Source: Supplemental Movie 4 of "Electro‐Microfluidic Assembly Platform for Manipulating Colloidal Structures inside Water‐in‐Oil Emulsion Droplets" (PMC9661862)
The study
The authors place water droplets in silicone oil on a glass slide with transparent, patterned electrodes under a thin hydrophobic coating, apply an alternating voltage, and study how particles suspended inside the droplets respond.

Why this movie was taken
It tests a mixture of two particle types in one droplet, one artificial and one biological: 6 wt% polystyrene beads (7 µm, dyed blue) and 6 wt% yeast cells (5-9 µm, with no dye mentioned). The two differ in electrical properties. The applied field is 60 Vpp at 300 kHz. The text says droplets in this series also contain 20 wt% PEGDA and a photoinitiator so that they can be cured later. It is a single-panel colour view on an inverted light microscope; the large circle is the droplet and the surroundings are oil. Frame interval, the moment the field is switched on and a scale bar are not given; the 7 µm beads can serve as a rough scale.

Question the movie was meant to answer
How do the beads and the yeast cells each move and arrange themselves within the same droplet under the field?

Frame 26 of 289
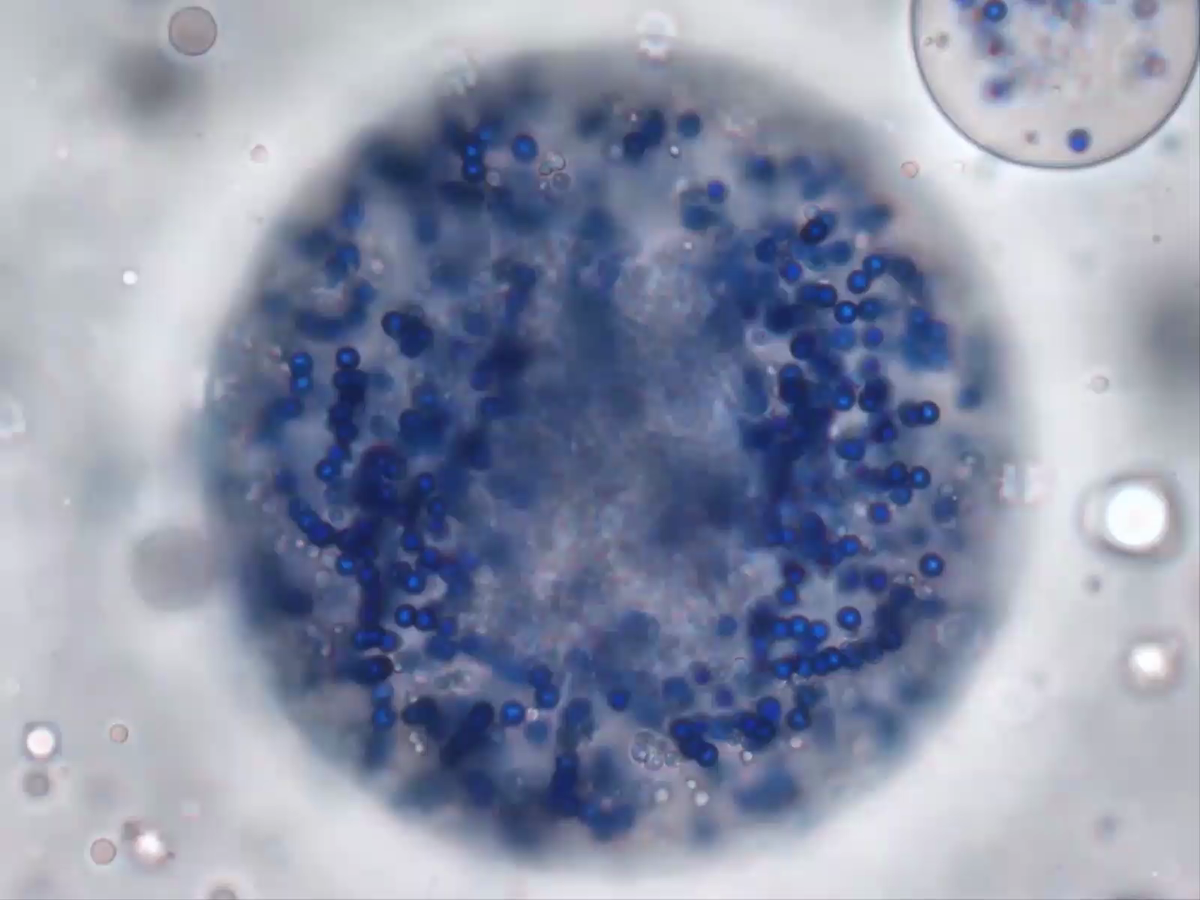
The droplet encloses living-type cells and inert beads of nearly equal size, so electrical structure, more than size, should separate them. A yeast cell is a conductive, ion-rich cytoplasm wrapped in a thin insulating plasma membrane and a porous wall; a polystyrene bead is insulating throughout. In other work, low-frequency fields charge the membrane and make intact yeast behave as insulators, whereas at hundreds of kilohertz the field increasingly couples through the membrane into the cytoplasm. In a poorly conducting medium, yeast can then be drawn to strong field while beads are pushed to weak field. The experiment asks whether 300 kHz sorts them this way; the medium's conductivity and the cells' viability, not given here, would decide.

At this point the two populations are unevenly mixed. Dyed beads crowd the flanks and lower periphery, many touching in short rows or clumps, which could reflect field-induced dipole attraction or earlier settling and sticking. Undyed, clear round bodies, probably yeast, sit in small clusters between beads near the lower edge. The paler, granular centre probably holds more yeast out of focus, with blurred beads. Whether the field is already on cannot be told from one frame, nor can budding or viability.

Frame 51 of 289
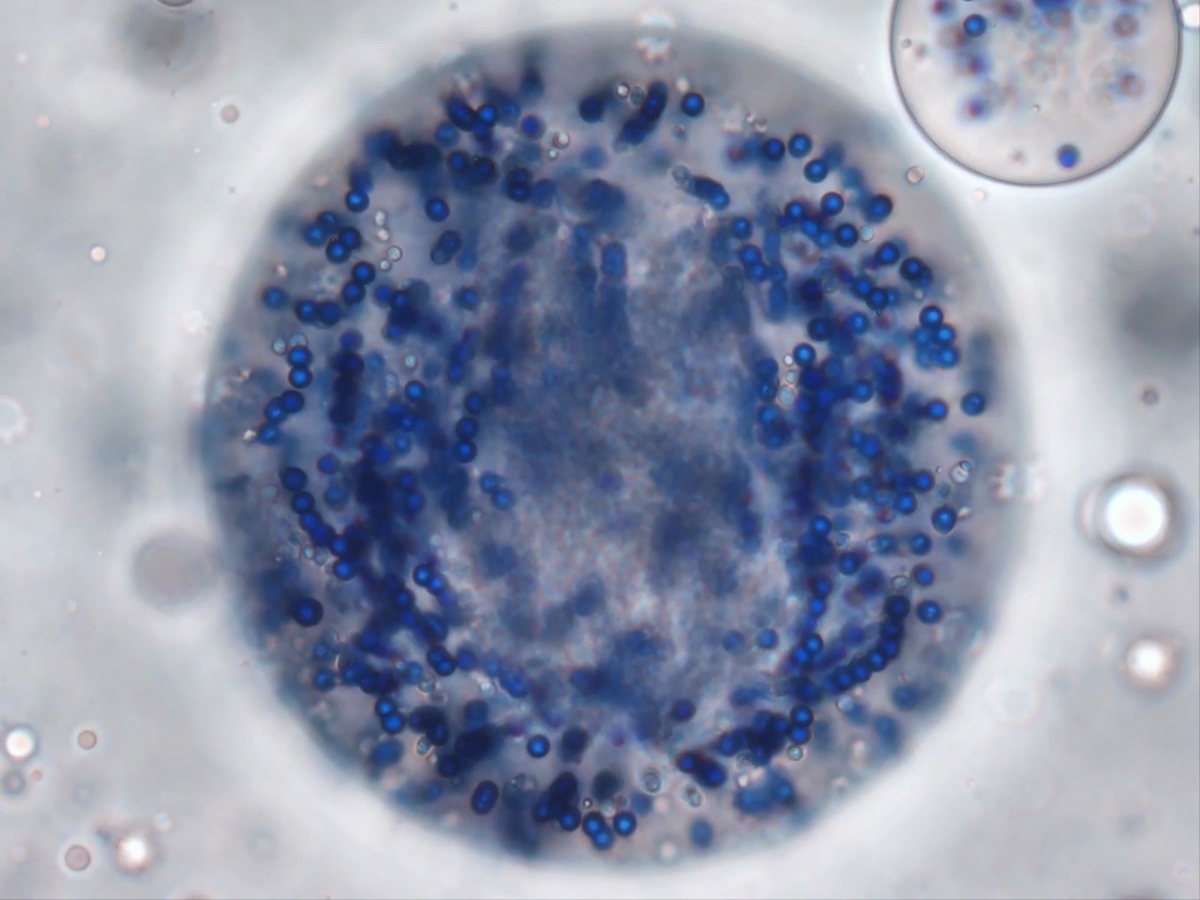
The beads and yeast start moving abruptly at frame 34, after eight almost motionless frames, and most beads in focus then spread outward. The typical bead travels about half its diameter toward the rim, and a quarter of them nearly a full diameter or more; the flank facing away from the small droplet moves least sideways. The pace falls steadily through the interval. Small stationary droplets in the oil stay equally sharp, so particles sharpening along the flanks probably moved up or down themselves, with little refocusing. The small neighbouring droplet begins to approach only after the same onset. Together these fit the field being switched on near frame 34, with beads pushed away from a strong central field. In the study's bead-only movie at the same voltage and frequency, beads also sit still and then leave the centre for the rim. Flow could carry some of this spread.

The yeast do not all follow. At the lower edge a clump of clear cells fades out of focus nearly in place while beads beside it move outward by almost a diameter, yet cells touching an inner bead on the small-droplet flank travel outward with it. In the upper centre, blurred beads become narrower, roughly parallel streaks, as expected if polarised particles attract end to end. Yeast and beads may already feel different forces, but contact and crowding still hold many neighbours together.

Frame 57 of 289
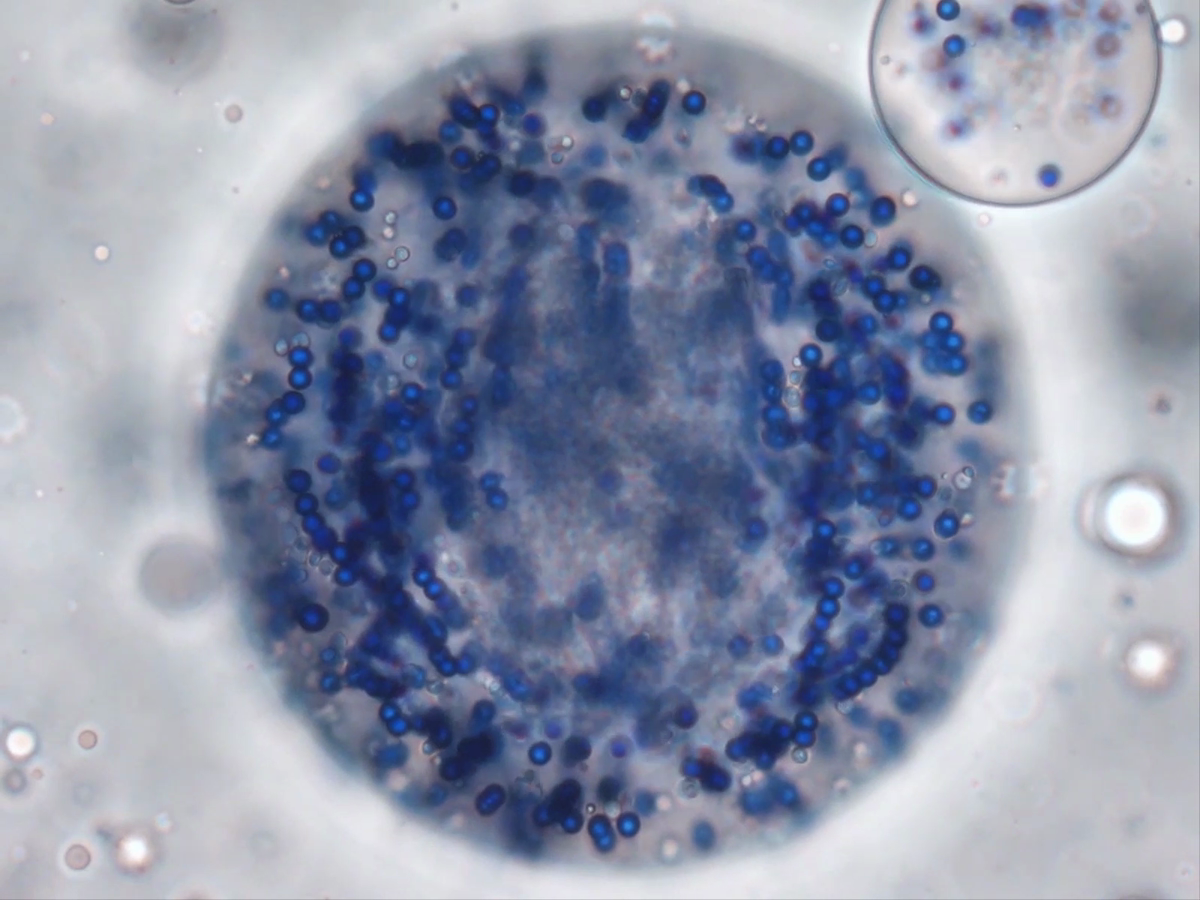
The beads continue to drift outward, more slowly than before, and the yeast wedged among them still move with their neighbours. On the flank facing the small droplet, beads creep toward the rim and downward by up to about half a bead diameter, and the clear cells between them, probably yeast, shift with them. The opposite flank barely moves. Beads repelled from a strong central field would drift this way, but shared motion also points to fluid drag or contact in the crowd; opposite dielectrophoretic forces on yeast and beads, if present, are not strong enough here to pull close neighbours apart.

In the lower part of that same flank, several beads form a clearer, continuous row. Dipole attraction between polarised beads could hold it, but beads rising or sinking into focus could also reveal a row that already existed.

The small neighbouring droplet speeds up as it nears the large one, carrying its contents along, while other small droplets in the oil stay put. Polarised water droplets attract more strongly as the gap closes, so this fits attraction in the AC field better than steady oil flow, although the stationary droplets may be stuck to the glass.

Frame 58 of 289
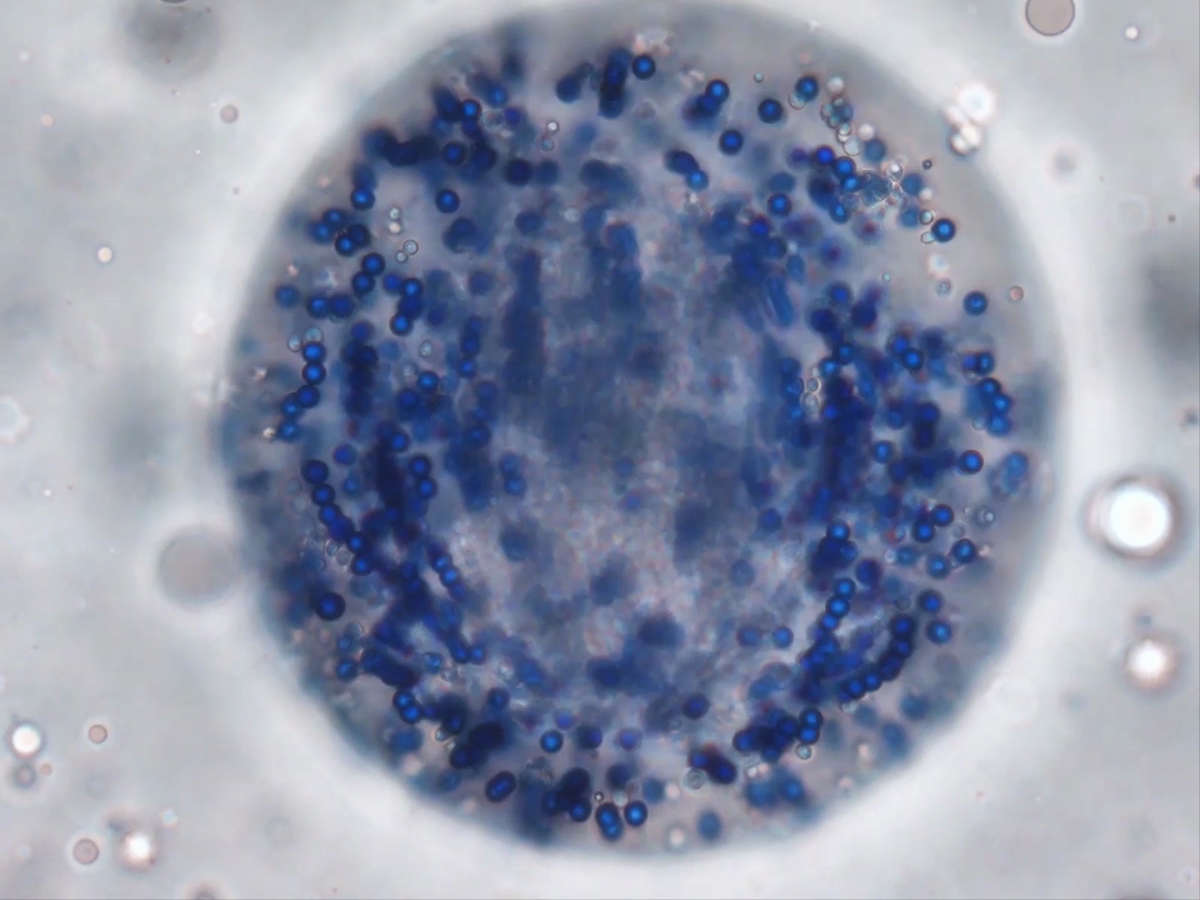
The small droplet has fused with the large one, delivering its yeast and beads in a single frame step. Its boundary is gone, and the large droplet is slightly wider and has shifted toward the fusion site, as expected when surface tension pulls two water volumes into one sphere. Polarised droplets in an AC field can thin and rupture the oil between them, so this makes an active field more likely, though contact alone can also cause fusion.

At the fusion site, a loose cluster of clear round cells, probably yeast, now lies among beads. Most probably came from the small droplet, though some may have been swept up from other depths. Nearby resident beads were pushed inward and down, whereas bead rows on the opposite flank and lower margin moved almost as units. A small yeast group beside the inner bead column also stayed together. Contact or dipole attraction therefore holds neighbours against this brief flow. The new mixture reflects fusion, not electrical sorting.

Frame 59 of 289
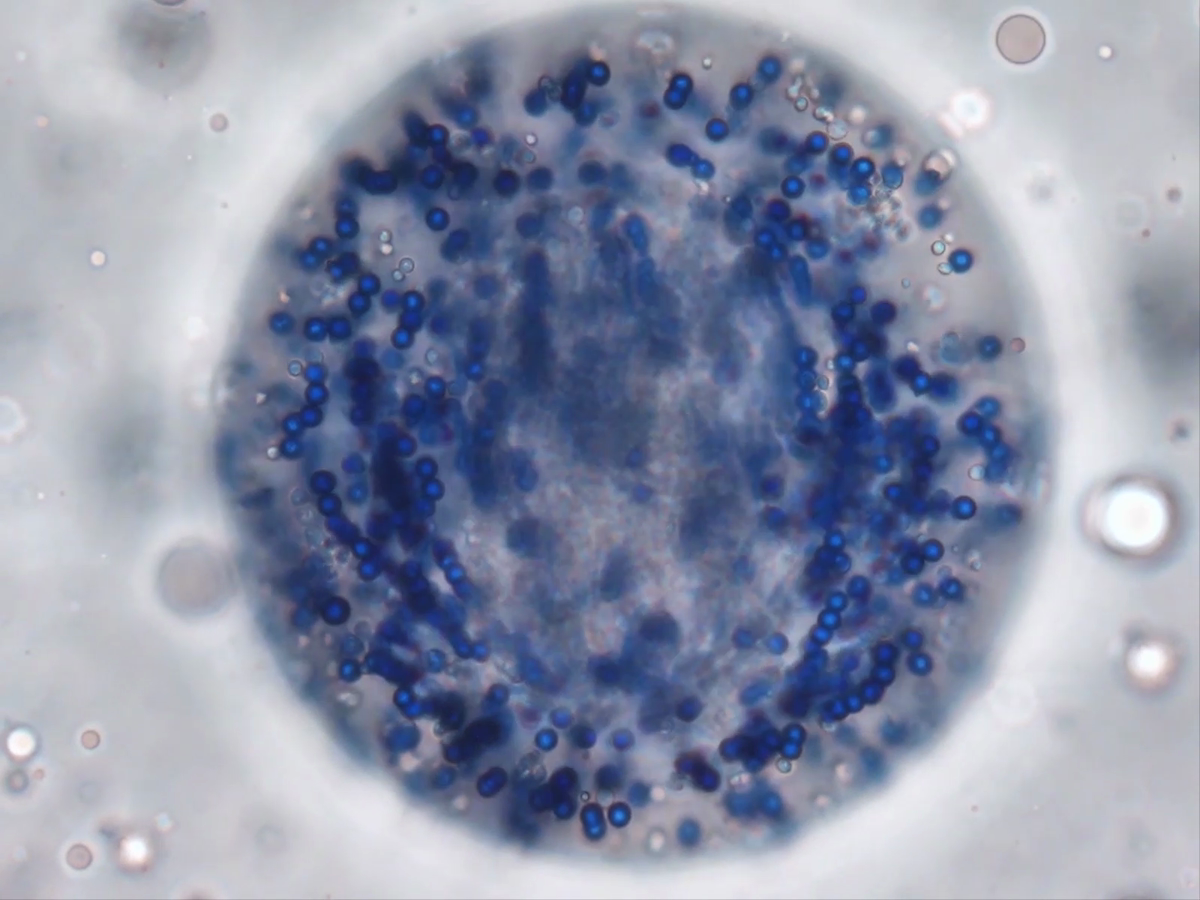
The merged droplet is still stirring its contents after fusion, and yeast and beads travel together. Particles near the rim stream away from the fusion site in both directions, along the upper margin and down each flank, by up to about two bead diameters in one frame. Several deeper bead groups move back toward the site, while much of the centre and lower margin hardly moves. This looks like a pair of circulating flows, probably driven by the relaxing interface or uneven surface tension after fusion. Field-driven flow could add to it, but the far slower drift before fusion favours fusion as the main cause.

The yeast behave as passengers. Near the fusion site, clear cells stay beside the same bead as it descends, the loose cluster shifts as a group, and cells beside the inner bead column keep their place. Contact or dipole attraction could hold them. Any opposing dielectrophoretic pull remains hidden beneath this drag, so mixing still outweighs sorting.

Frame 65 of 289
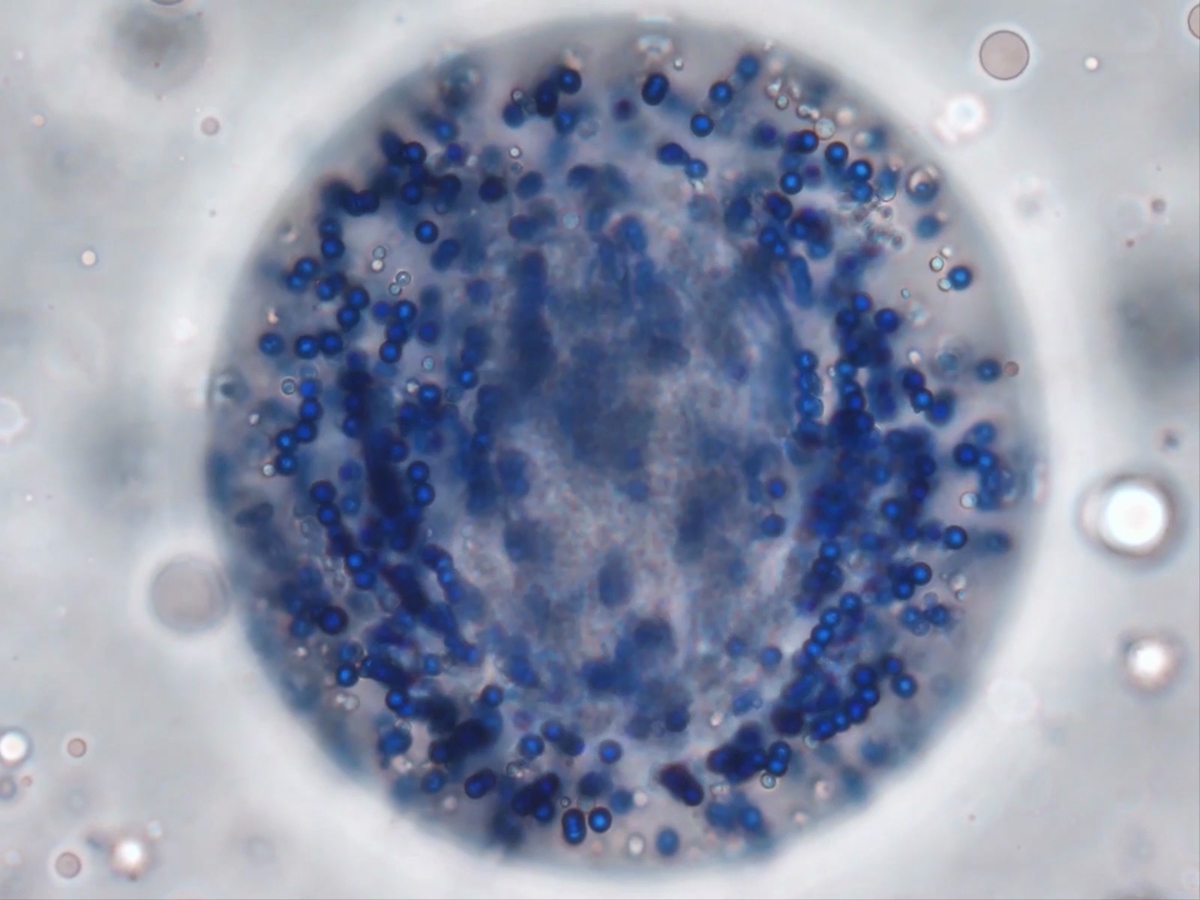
The stirring left by fusion is dying down, and yeast and beads are settling into the new mixture without sorting. On the flank below the fusion site, beads near the rim descend about one diameter in all, with steps shrinking to a crawl by the end. Part of this is the whole droplet drifting away from the site; relative to that drift, rim particles still stream away while the inner bead column lags. The decay strengthens the case for fusion as the main driver, since steady field-driven flow should persist. The slow tail probably reflects the interface still relaxing.

The yeast remain passengers. Clear cells beside a bead near the fusion site descend with it, a cell beneath the lower bead cluster stays beside it, and those along the inner column hold their place. Bead rows also keep their order as drag weakens, consistent with contact or dipole attraction. Any dielectrophoretic sorting should become easier to see as flow fades, but none is visible yet.

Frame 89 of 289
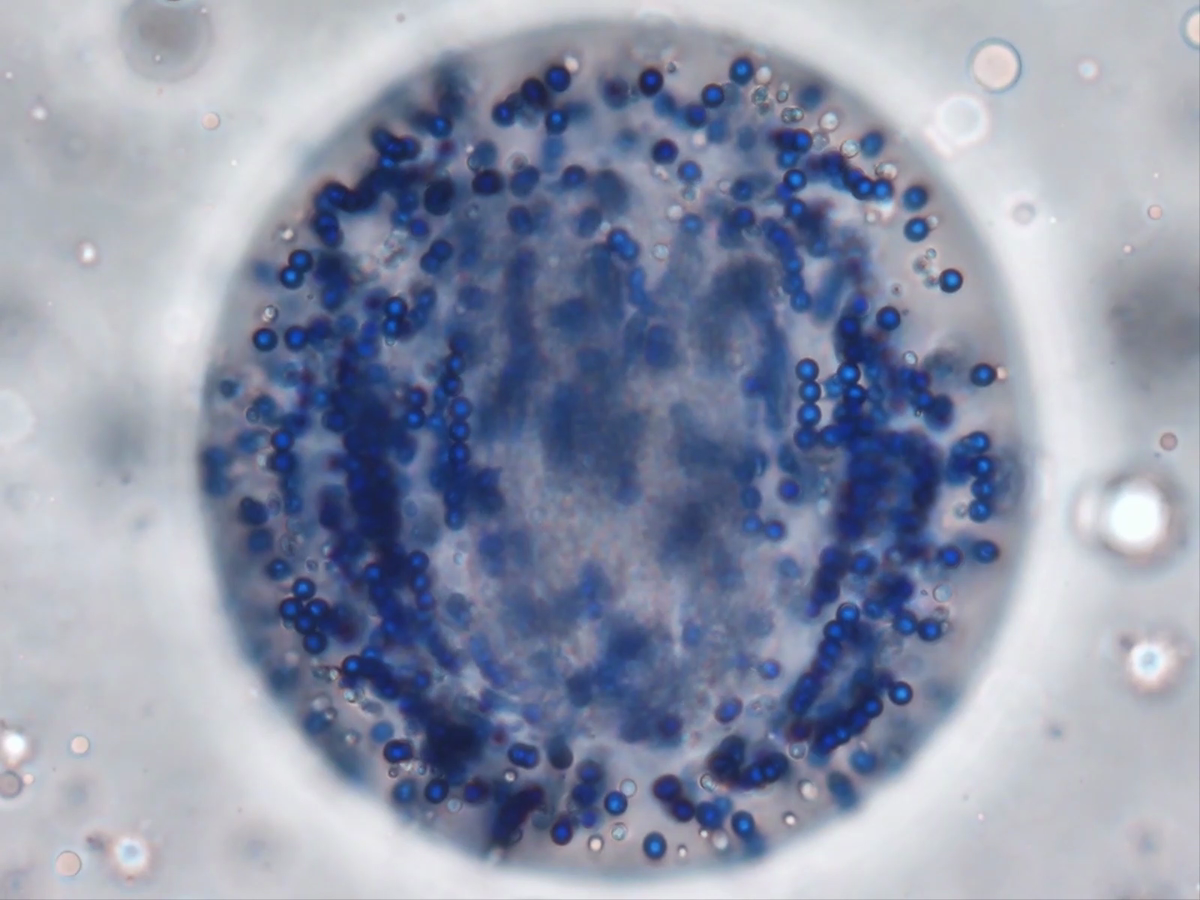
The beads keep moving outward and become more ordered along both flanks, while the yeast stay scattered among them. On the flank away from the first fusion site, inner beads travel toward the dense bead band by nearly one diameter, even allowing for the droplet's own drift, fast at first and almost at rest by the end; behind them other beads resolve into a nearly straight row. Opposite, the inner column sharpens, beads near the rim line up roughly parallel to it, and lower-flank beads descend by up to about a diameter. Stirring from the fusion had largely faded before this began, so repulsion of beads from a strong central field is a likely cause, though residual flow may add to it. The shared direction of the rows suggests polarised beads attracting end to end along the local field; rows drifting into focus could contribute.

Clear cells, probably yeast, remain near the upper rim, beside a bead below it, and outside the lower bead band. They form no comparable long rows, but with so few in focus a weaker yeast dipole cannot be inferred, and no clean sorting is visible.

A small, pale neighbour touching the lower flank vanishes abruptly at frame 80, most likely by fusion. Nearby beads shift by only about half a diameter, probably because its volume was small, and the ordering had already begun.

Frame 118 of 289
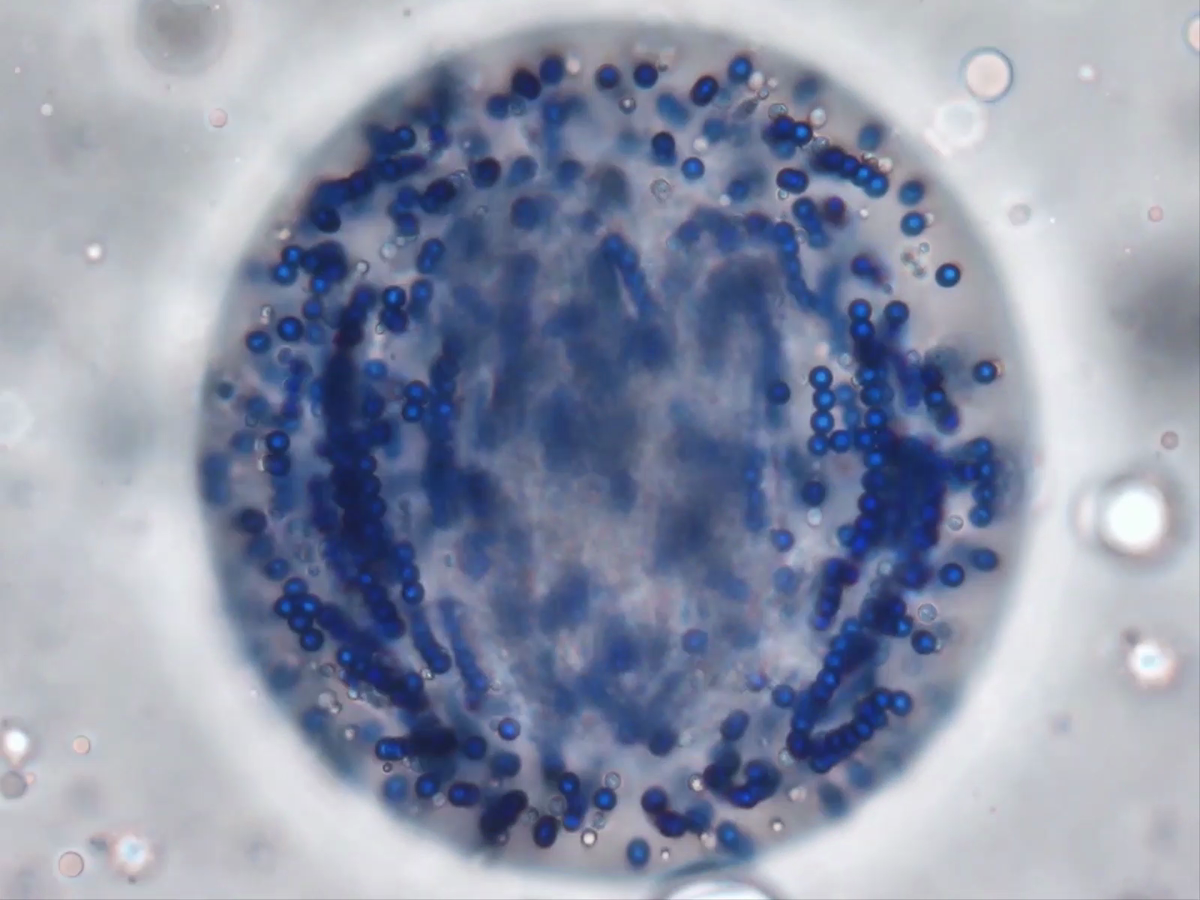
The beads are consolidating from a loose crowd into longer chains, while the yeast stay mostly outside them. On the flank away from the first fusion site, the broad bead band tightens into slender, curved strands running toward the lower rim. Opposite, a row of touching beads lengthens beside the short inner column, which shifts outward by just over half a diameter but stays intact. Focus changes and then returns during the interval, so I compare only its ends, where focus looks similar; the abrupt shifts between are not chaining steps. The net ordering strengthens the case for end-to-end dipole attraction, although depth differences still matter.

Clear cells, probably yeast, still sit beside a bead near the upper rim, in the lower periphery and by the inner column, but none form long rows. If yeast polarise opposite to beads, mixed end-to-end contacts would be unfavourable; too few are in focus to test this. A small droplet now abuts the lower rim, unfused.

